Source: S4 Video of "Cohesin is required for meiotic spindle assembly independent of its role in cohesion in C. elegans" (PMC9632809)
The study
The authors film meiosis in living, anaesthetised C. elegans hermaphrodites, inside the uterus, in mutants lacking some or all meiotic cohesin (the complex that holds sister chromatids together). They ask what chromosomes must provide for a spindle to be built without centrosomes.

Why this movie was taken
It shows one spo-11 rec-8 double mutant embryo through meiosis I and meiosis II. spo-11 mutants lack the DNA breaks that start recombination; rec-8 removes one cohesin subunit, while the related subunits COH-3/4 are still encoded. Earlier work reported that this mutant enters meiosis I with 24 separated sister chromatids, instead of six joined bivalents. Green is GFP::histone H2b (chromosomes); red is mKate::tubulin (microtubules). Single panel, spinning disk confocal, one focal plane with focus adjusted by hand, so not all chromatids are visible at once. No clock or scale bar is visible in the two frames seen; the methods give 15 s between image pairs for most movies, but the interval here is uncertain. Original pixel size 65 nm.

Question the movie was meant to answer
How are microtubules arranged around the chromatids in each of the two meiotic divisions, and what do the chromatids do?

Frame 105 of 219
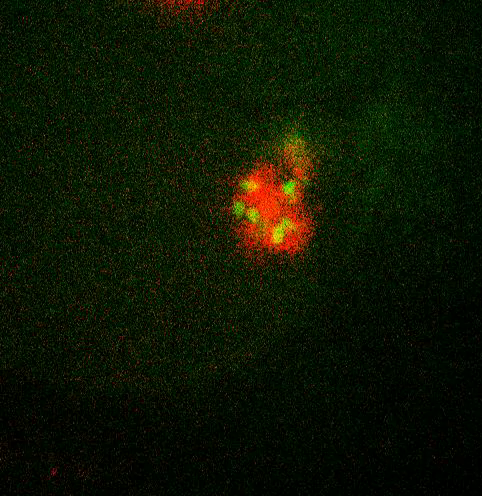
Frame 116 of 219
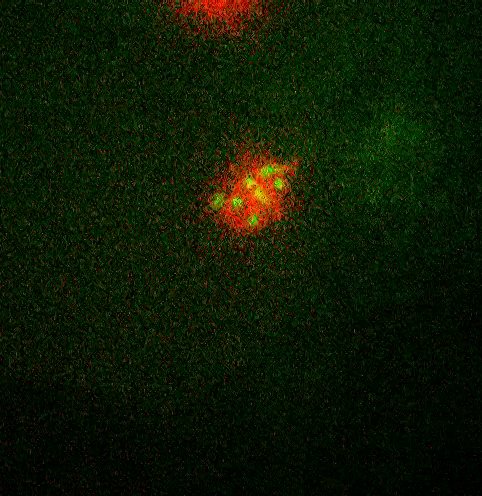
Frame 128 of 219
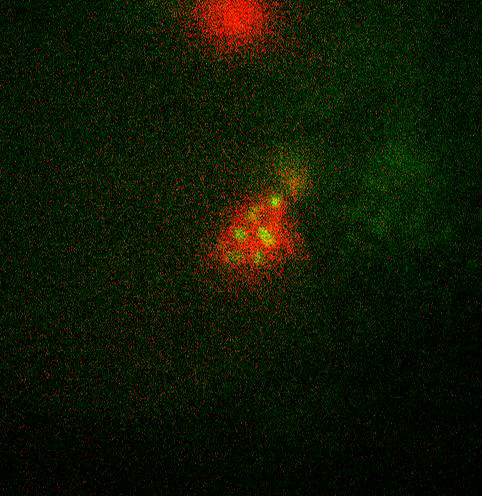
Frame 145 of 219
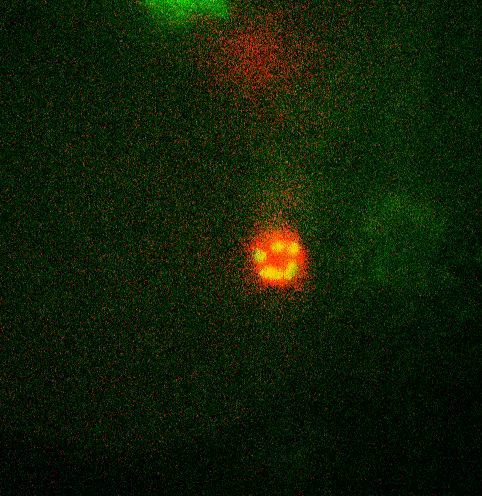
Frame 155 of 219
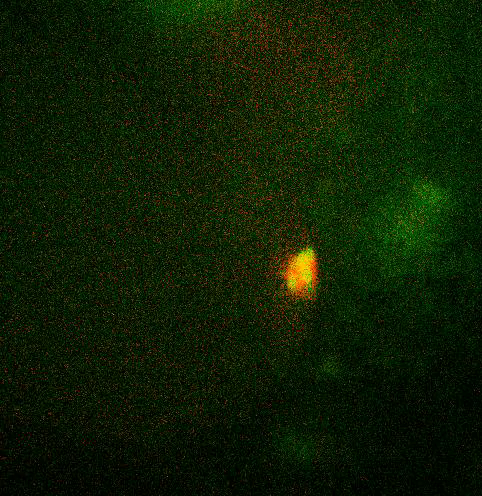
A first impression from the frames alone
Chromatids form a shell around a microtubule core, possibly an anaphase without an axis. Seen: at frames 116 to 128 H2b bodies lie through the mass, but by 144 to 145 about five lie in a ring near its edge with microtubules filling the middle, just before collapse. Known: in normal anaphase microtubules lie between chromosome sets that have moved outward to opposite poles. Inference: chromatids may run outward along microtubules as in anaphase A, but in every direction because there are no two poles. If so, the anaphase movement machinery works and only direction is missing. An end-on bipolar spindle, or one favourable plane, could look the same.

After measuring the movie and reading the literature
Chromatid ring shrinks inward, not outward anaphase
In one worm embryo whose second meiotic spindle has no poles, a hollow ring of chromosomes is seen for about 13 frames, but in that focal plane the chromosomes move inward with the shrinking microtubules, and whether the ring is a true shell cannot be told.

A shell can only be shown with a z-stack, and none exists at this stage; this is one embryo (1 of 1) in one hand-focused plane.

In this spo-11 rec-8 embryo the second meiotic division builds a microtubule mass without poles. The first reader saw chromatids in a ring at its edge before collapse, and asked whether this is an anaphase in which every chromatid moves outward.

The ring is there. From about frame 135 to 147, four to five histone bodies surround a centre with tubulin but little histone. The inner-to-outer histone ratio has a median of 1.14, against 2.07 in frames 116-126 and 2.08 in 148-155. By peak position it is weaker: 7 of 13 ring frames have an empty middle, against 8 of 21 before. The tubulin-rich middle is not new.

The movement fails. Mean distance of the bodies from the centre, relative to mass size, is 0.61, 0.55, 0.56 and 0.56 in successive periods, with no trend through the ring (p=0.86). Four bodies followed through 140-144 have pair distances of 29.5, 27.5, 26.8, 26.1 and 27.1 pixels, while the mass shrinks from 36 to 31 pixels in radius over 135-147. In meiosis I of the same embryo the measurement finds body radius doubling, 17 to 35 pixels. In plane, chromatids go in or hold still.

Is it a shell? Evidence is mixed. A simulated solid ball looks hollow in 24-35% of slices (sizes assumed), hollow planes come and go in the rec-8 and quadruple-mutant movies, and 11 of 13 contraction frames of one of these keep a central body. Against my reading, the hollow survives an apparent refocus at 138-139, and the inner histone ratio falls during contraction in 3 of 3 contractions in those other mutants. I put a real centre-poor arrangement at about 25%; its cause is untested.

The source paper reports that this mass shrinks without separating chromatids in 13 of 13 embryos, and apolar in 8 of 8 by GFP::MEI-1, without mentioning a ring in the passages read. Its panels disagree: an arc in this genotype's anaphase II, ring-like outlines in some metaphase II panels, filled masses in others. AIR-2 between chromosomes at rec-8 anaphase II is also published.

Nearest papers opened: kinesin-14 depletion, where a microtubule ball does segregate chromosomes, sometimes along several axes, and monopolar spindles, with inward anaphase movement. What is left as new is only a hollow plane.

Verdict: ring real in one plane, shell unproven, outward anaphase not supported.

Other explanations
1. Real but contracting centre-poor arrangement or shell (about 25%). For: persistence, refocus, and the fall of the inner ratio in 3 of 3 other contractions. Against: by peak position only 7 of 13 ring frames here and 2 of 13 in S3 MII are empty in the middle; bodies are not nearer the edge. Needs z-stacks.
2. Outward anaphase A without an axis (about 3%). For: the paper reports AIR-2 moving between chromosomes at rec-8 anaphase II, so some anaphase chemistry runs. Against: no outward movement, absolute or relative, with a positive control. Untested: movement along the optical axis, or an outward force masked by contraction.
3. End-on bipolar spindle or two stacked discs (about 2%). Against: paper scores 13/13 MII spindles disorganised without separation and 8/8 apolar by GFP::MEI-1; one chromatin mass follows. Not excluded in this embryo by a stack.
4. Pure imaging artefact (under 1%): bodies sharp, frames stable over 139-146.

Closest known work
PMC9632809 (source; opened): same genotype, shrinkage without separation. Left as new: only the hollow plane, unproven as a shell.
PMC5614648 (opened), nearest other paper: klp-15/16(RNAi) oocytes form a 'microtubule ball' with diffuse ASPM-1, then bundle and segregate chromosomes, sometimes along different axes, with SPD-1 and centralspindlin between sets. Same: ball without poles, smaller in early anaphase. Differs: chromosomes separate.
PMC4481507 (opened): klp-18(RNAi) monopolar spindles; chromosomes move inward at anaphase in both divisions. Differs: one central pole; ASPM-1 is dispersed in rec-8 MII.
PMC7571700 (abstract opening only; not opened): polar body contractile ring and extrusion do not need bipolarity in klp-18 mutants.

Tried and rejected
Absolute and relative body radius; histone-weighted radius; inner/outer ratios; four bodies linked by hand; meiosis I positive control; same measures on all frames of three contractions in S2 and S3; ball and shell simulation; frame correlation for focus. Rejected: outward anaphase, end-on spindle, pure artefact. Not possible: z-stack test, second embryo of this genotype. Some segmentations (107-113, 127; S3 42-46; S2 86-90) include neighbours or jump and were not relied on individually; window boundaries in a check were chosen by eye from mass radius; peak counts vary with threshold.

